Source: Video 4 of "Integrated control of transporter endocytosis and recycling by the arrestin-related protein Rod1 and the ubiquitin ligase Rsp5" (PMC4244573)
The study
The authors use microfluidics and live-cell imaging of Saccharomyces cerevisiae to ask where in the cell Rod1 acts when glucose triggers endocytosis of nutrient transporters. Rod1 is an adaptor for the ubiquitin ligase Rsp5; earlier work showed that it is needed for glucose-induced ubiquitylation and degradation of the lactate transporter Jen1.

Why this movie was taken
To follow Rod1 itself during a change of carbon source. Wild-type cells expressing Rod1-GFP were grown in lactate medium, trapped in a microfluidics chamber at 30°C and filmed while glucose was supplied. Single greyscale panel; brightness is Rod1-GFP fluorescence, imaged by spinning-disk confocal with a 100x objective; the images were denoised. No other marker is shown. The printed label reads "Lactate" in the first frame and "+Glc" in the last. The printed clock (min:s) runs from 00:00 to 59:30 over 120 frames, about 30 s apart. No scale bar; the camera pixel was 149 nm, but the movie may have been resized.

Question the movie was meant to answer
Does the distribution of Rod1-GFP within the cell change after glucose is added, and if so, when and for how long?

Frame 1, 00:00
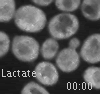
These budding yeast are living on lactate, and most of their Rod1 is spread through the cytosol. Rod1-GFP fills each cell and its one visible small bud, and dims over large rounded areas that are probably vacuoles, though a nucleus could account for some without a marker. It is not concentrated at the cell edge, where transporters would sit in the plasma membrane. A few cells hold small brighter patches, so some Rod1 may already be on internal membranes, but local cytosolic crowding, autofluorescence or denoising could also give this mottling.

On lactate, yeast import their carbon through Jen1. Once glucose arrives, Jen1 is no longer needed: Rod1 brings the ligase Rsp5 to it, and the ubiquitylated transporter is internalised and sent to the vacuole for degradation. Other work indicates that in lactate the kinase Snf1 keeps Rod1 phosphorylated and bound to 14-3-3 proteins, and that glucose triggers its dephosphorylation through the phosphatase PP1 and its activation by ubiquitylation. The diffuse pool here fits a mostly inactive adaptor, although localisation alone cannot show activity.

Glucose will test where Rod1 goes when activated: to the plasma membrane, if it acts at internalisation, or to Golgi or endosomal compartments, if it sorts cargo inside the cell.

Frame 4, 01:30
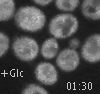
Rod1 has not yet visibly relocated, although glucose has been supplied since at least 00:30. In the cells that remain, Rod1-GFP is still mainly cytosolic, with no rim along the plasma membrane and no clear set of lasting puncta. The grains shift from one time point to the next, which weakens my earlier suggestion that they mark internal membranes, though small moving compartments could look similar.

This does not mean the cells have missed the glucose. In other work, Snf1 signalling falls within minutes or less, so Rod1 may already be losing phosphate and 14-3-3 binding, neither of which this reporter shows. Recruitment to a membrane may need those steps first, and the sugar may also take time to replace lactate in the chamber.

One cell disappears by 00:30, probably swept off by the medium switch. At 01:30 the bud dims and the vacuole-like areas change outline together, so a focus shift is likelier than Rod1 loss or vacuole remodelling.

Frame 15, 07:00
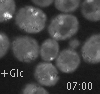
Rod1 has now begun to gather on discrete intracellular structures, a few minutes after the switch to glucose. It is still diffuse at 02:30; the first clear Rod1-GFP puncta appear around 04:00, and by 07:00 most cells show one to a few, unevenly timed between cells. The cytosolic signal falls by about a third from its starting level by 07:00, but so does the mean signal of the whole cell section with its puncta included. Transfer to puncta in this plane therefore explains little of the loss. Cell outlines also widen over these minutes, so swelling probably dilutes the adaptor; bleaching, a pH effect on GFP or Rod1 loss could add to it.

No continuous rim forms at the plasma membrane. Most puncta lie within the cytoplasm, some beside vacuole-like areas, which favours Golgi or endosomal membranes and a role in sorting internalised transporters. A few sit near the cell edge, so brief action at the surface is not excluded, and without a marker protein clusters also remain possible.

The lag fits a need for Rod1 dephosphorylation and ubiquitylation first, or for cargo to arrive at these membranes; this reporter cannot distinguish them.

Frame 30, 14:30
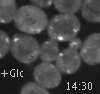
Rod1 recruitment to internal structures is sustained rather than a brief pulse. From 07:00 to 14:30 most cells repeatedly show one to several bright Rod1-GFP puncta above a still substantial cytosolic pool, so only part of the adaptor is concentrated there at any moment. The small bud, nearly uniform at 07:00, shows a faint patch at 08:00, has bright puncta by 12:00 and holds an elongated cluster at 14:30.

Individual puncta rarely stay put between time points: one cell shows several at 13:00 and only weak ones at 14:30. Moving compartments leaving the focal plane would explain this, as would Rod1 cycling on and off membranes. In yeast, Golgi cisternae are scattered and mature within minutes, which fits a trans-Golgi or endosomal identity, still unproven here.

The cells' outlines keep widening, to roughly 15% more area than at 00:00, so swelling probably continues to dilute the cytosolic pool. Many puncta lie near the cell edge, but in cells with a large central vacuole-like area the cytoplasm is only a thin shell, so this need not mean plasma-membrane binding. No continuous rim has formed. Persistent recruitment would suit continued sorting of internalised transporters, though cargo is not visible.

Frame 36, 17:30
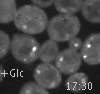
Rod1 is still engaged on internal structures, but which cells show it keeps changing. The cell just below the budded one is almost diffuse at 14:30 and 15:00, gains a Rod1-GFP punctum at 15:30 and has several by 16:30. Meanwhile, the large cell above the budded pair loses its brightest puncta after 15:00, keeps one small punctum at 16:30 and looks nearly diffuse by 17:30. Because neighbours gain and lose puncta independently, a focus shift of the whole field cannot explain this. Single compartments leaving the plane still could, as could Rod1 release.

Some puncta seem to last a minute or more near one place, while others are gone by the next time point. In other yeast work, late Golgi compartments marked by Sec7 are mobile and appear and disappear with a lifetime of a few minutes (PMC6703704), so brief Rod1 residence on maturing trans-Golgi membranes is plausible, though unproven.

No plasma-membrane rim appears, and the cytosolic pool shows no clear rise as puncta fade. There is no sign yet that the response is ending. A cell that drifts in at 17:00 shows bright patches by 17:30.

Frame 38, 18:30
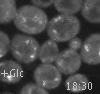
Rod1 continues to engage internal structures, and its absence from a cell can be brief. The large cell above the budded pair, nearly diffuse at 17:30, shows a bright Rod1-GFP punctum at 18:00 and several elongated patches at 18:30, so its earlier loss was not the end of its response. The cell below the pair goes the other way first: its puncta are gone by 18:00, then new ones appear elsewhere by 18:30. The small wedge-shaped cell beside the pair also gains faint patches, while the bud's single bright punctum gives way to a weaker, mottled cluster.

Turnover within 30 s fits mobile Golgi or endosomal compartments crossing a thin optical section, Rod1 binding and release, or both; this sampling cannot follow individual structures. Several patches lie between a vacuole-like area and the cell edge, but no continuous plasma-membrane rim forms. The finest speckling may be denoising.

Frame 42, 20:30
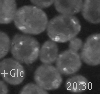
Rod1 stays engaged on internal structures, and this interval shows some engagements lasting longer than one time point. In the large cell flanking the bud, a bright Rod1-GFP cluster keeps nearly the same position from 18:30 to 19:30, has faded by 20:00, and is followed by a punctum elsewhere at 20:30. A lifetime of at least a minute suits the brief residence on maturing late Golgi membranes suggested earlier. An endosome drifting out of the plane would look similar.

The mother of the bud gains a patch at 20:00 that is a bright punctum by 20:30, while its bud becomes nearly uniform. The large cell above them changes its puncta at almost every time point. The cell nearest the label loses its bright patch by 19:00, but its outline changes at once, so movement or focus may explain that loss.

Puncta are somewhat weaker at 20:00, yet about as many cells still hold them through 20:30, so the response is not clearly declining. No plasma-membrane rim has formed.

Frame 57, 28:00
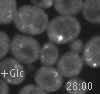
Rod1 is still being recruited to internal structures about 24 minutes after its first puncta, but its engagement now differs more between cells. The mother of the bud alternates: its bright punctum is gone by 21:00, Rod1-GFP patches return around its periphery at 23:30 and 24:00, and after 24:30 only weak, brief spots remain to 28:00. Its bud engages at other moments, with a bright patch at 22:30 to 23:00 and weaker ones at 26:00 and 26:30, when the mother also has a small spot beside the neck. Local differences in cargo reaching the sorting membranes could cause this, but compartments outside the focal plane could mimic it.

Its neighbours remain active. The large flanking cell is nearly diffuse at 24:00, has a bright cluster at 25:30, fades by 27:00 and shows several structures at 28:00. In the large cell above the pair, bright Rod1-GFP repeatedly returns to one pocket of cytoplasm beside the vacuole-like area. Golgi or endosomal membranes probably collect in that wider space, with successive compartments recruiting Rod1, although one long-lived cluster moving through focus is possible. No continuous plasma-membrane rim appears.

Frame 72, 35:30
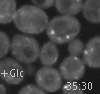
Rod1 recruitment continues past half an hour in glucose, and the mother of the bud shows how briefly a cell can engage. It is nearly diffuse at 28:30 and 29:00, has a bright Rod1-GFP patch along one side at 29:30 and two separate puncta at 30:00, and is almost diffuse again by 30:30. Faint patches follow at 31:00 to 34:30, then at 35:30 it shows a bright punctum close to the bud neck and weaker ones around its periphery. Its bud is out of step, with a patch at 32:00 to 32:30, a weaker one at 33:00 and almost none by 35:30. Whether any compartment crossed the neck cannot be told at this sampling.

Elsewhere, the cytoplasmic pocket in the large cell above gains and loses brightness repeatedly: it is bright at 30:30, weaker at 31:30, bright again at 33:00, dimmer at 34:00, then replaced by separate puncta at 35:30. That fits successive Golgi or endosomal compartments, or one cluster moving and dispersing. From 34:30 to 35:30 fewer cells hold strong puncta than before. A few spots lie along one cell's edge at 30:30, so brief surface action remains possible, but no continuous plasma-membrane rim forms.

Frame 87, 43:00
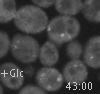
Rod1 engages internal structures less strongly through most of this interval but does not disengage. In the large cell above the budded pair, the bright puncta of 35:30 give way to smaller ones, with one near the edge at 39:30, and a nearly diffuse state at 40:30; bright patches refill the same cytoplasmic pocket at 41:30, a peripheral punctum follows at 42:00, and a bright one lies in the pocket at 43:00. The mother stays intermittently engaged, with a Rod1-GFP patch at 37:00, another at 38:30 to 39:00, puncta at 41:00 and 41:30, and patches beside vacuole-like areas at 43:00.

The cell just below them keeps some patches throughout, especially bright at 39:00, so the lull is not a synchronised end to the response. Less cargo reaching Golgi or endosomal membranes could make recruitment sparser, but that is a guess. Puncta become more common at 41:00, yet between 40:30 and 41:00 vacuole-like areas change in several cells and the bud dims and narrows. The new focal plane may therefore account for part of that recovery, and it prevents calling bud separation. No continuous plasma-membrane rim forms.

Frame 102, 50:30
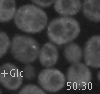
Rod1 recruitment rebounds and then becomes sparse in most cells. At 44:00 Rod1-GFP puncta are bright in several cells without a new focus step, supporting a real if short recovery after the weak signal at 42:30. The mother of the bud loses its patches by 44:30 and afterwards shows only isolated spots, at 46:00 and 49:00. The cell below the pair lasts longer, with bright puncta from 46:30 to 48:00, but is almost diffuse by 50:30. The small wedge-shaped cell has its own brief punctum at 47:30 to 48:30. The large cell above keeps recognisable vacuole-like areas at 44:00, 49:00 and 50:30 while its puncta weaken, so a focus change alone is an unlikely cause.

Rod1 may be leaving Golgi or endosomal membranes as less transporter remains to sort; glucose is still present, so renewed Snf1 inhibition of Rod1 seems less likely. At 50:30 one bright punctum persists in the large cell on the far side of the wedge-shaped cell, while the cell flanking the bud has only faint spots. Earlier lulls reversed, so this is a possible decline, not an established end. The bud looks larger by then, consistent with growth, although focus may contribute.

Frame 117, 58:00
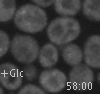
Rod1 is still recruited to internal structures nearly an hour after the switch, so the sparse state at 50:30 was not the end of the response. The cell below the budded pair, then almost diffuse, shows Rod1-GFP patches around its vacuole-like area at 53:00 and bright ones near its edge from 53:30 to 55:30, before becoming largely diffuse by 57:00. Its neighbours follow other schedules: the large cell flanking the bud has a patch at 51:00, one very bright punctum at 53:00 and another bright one at 56:30, each short-lived. The large cell above has a single punctum at 57:30, and the bud shows small ones at 56:00, 57:00 and 58:00.

By 58:00 most cells hold mainly cytosolic Rod1 with weak patches. This suits intermittent recruitment to Golgi or endosomal membranes, perhaps as less cargo remains to sort. The cytosolic signal barely dims over this interval, so uniform bleaching would not by itself weaken puncta relative to it. The mother has isolated spots at 52:00 and 54:30, then looks featureless; its vacuole-like area has also faded, so leaving focus may explain that. No continuous plasma-membrane rim forms, so sustained binding there remains unsupported, although brief contact could be missed.

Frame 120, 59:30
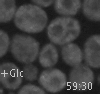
Rod1 ends the movie mainly cytosolic, with recruitment to internal structures now sparse and brief but not abolished. At 58:30 single bright Rod1-GFP puncta appear in a large, otherwise diffuse cell and in the small cell beside it, and both are gone by 59:00. The large cell above the pair loses the patch between its small vacuole-like areas by 59:00, when a weak spot appears at its opposite edge, although those areas stay recognisable, so a whole-cell focus change is unlikely. Only faint patches remain in most cells at 59:30, while the bud has lost its small puncta.

Across the hour, Rod1 shifts from diffuse to punctate within several minutes of glucose, then engages repeatedly, with weaker and rarer recruitment late on. That suits transient action at the trans-Golgi or endosomes, perhaps declining as cargo is cleared. Puncta lose contrast against a cytosolic pool that is almost steady after 40:00, so uniform bleaching is a poor explanation, though a changed focal plane could contribute. The lack of a continuous plasma-membrane rim favours internal sorting but cannot exclude brief surface action; compartment markers and visible Jen1 would be needed.

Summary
Rod1 is the adaptor that brings the ubiquitin ligase Rsp5 to transporters such as Jen1, which yeast need on lactate but discard when glucose arrives. At 00:00 Rod1-GFP is mainly cytosolic, and it stays so until about 02:30. Clear puncta appear near 04:00, and most cells have them by 07:00. This lag may reflect the dephosphorylation and ubiquitylation known from other work (PMC6387238, PMC9398028), cargo transport, or medium exchange.

Recruitment stays strong to about 34:00, although each cell gains and loses puncta repeatedly, some within 30 s. It weakens from about 34:30 to 40:30, recovers briefly at 41:00 and 44:00, and is mostly sparse from 45:30, with brief returns until 58:30. The focal plane shifts at 41:00, which may exaggerate that first recovery. At 59:30 Rod1 is again mostly cytosolic.

Mobile, short-lived puncta suit the trans-Golgi or endosomes, where Rod1 could direct internalised transporters to the vacuole. In a companion movie of the same study, Rod1-GFP puncta come to overlap the late-Golgi marker Sec7 after glucose, which favours the trans-Golgi. The late decline may mean less cargo remains, but cargo is not marked here.

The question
Yes: after glucose, part of Rod1 moves from the cytosol to discrete structures. The movie answers this clearly for the change itself and partly for its timing and place. Compare 00:00, diffuse, with 13:30 and 23:00, punctate. Onset is about 04:00, and the response is widespread by 07:00. Recruitment is intermittent but outlasts 40 minutes (44:00), then becomes sparse by 59:30. A precise end cannot be given, because lulls reversed and focus affects detection. No continuous plasma-membrane rim forms, which favours internal action, but peripheral puncta leave brief surface contact possible. This movie marks no compartment, does not show Rod1 activity and has no lactate-only control. In a companion movie with repeated glucose pulses, puncta form within about three minutes of each pulse and largely vanish within about a minute of returning to lactate, so recruitment depends on glucose and reverses.

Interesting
1. Neighbouring cells recruit Rod1 out of step: at 14:30 the budded mother has bright puncta while the cell below is nearly diffuse, a pattern that later changes. Cargo might reach sorting membranes in bursts. The asynchrony is clear, but its cause is uncertain because only one plane is seen. Fast z-stacks with Sec7 and endosomal markers, plus Jen1, would test this.

2. Cells lose about a third of their cytosolic Rod1-GFP signal by 07:00 and about half by 59:30. Puncta do not account for the early loss, because the mean including them falls almost as much. Cell outlines widen by roughly 15% in area by 14:00; in the companion pulse movie they widen in glucose and narrow again in lactate, while part of the signal returns. Swelling may therefore dilute Rod1, with bleaching, turnover or pH adding to the loss. I am fairly sure of the pattern, less of its cause. Free GFP, a volume marker and immunoblots would separate these.

3. The small bud concentrates Rod1 by 12:00, often out of step with its mother, and its outline grows roughly fourfold in area by 59:30, though focus may contribute. A growing bud may therefore sort transporters independently, using its own Golgi or endosomes. Recruitment and growth are fairly clear; independent sorting is a guess. Tracking photoconvertible Jen1 in mother and bud would test it.

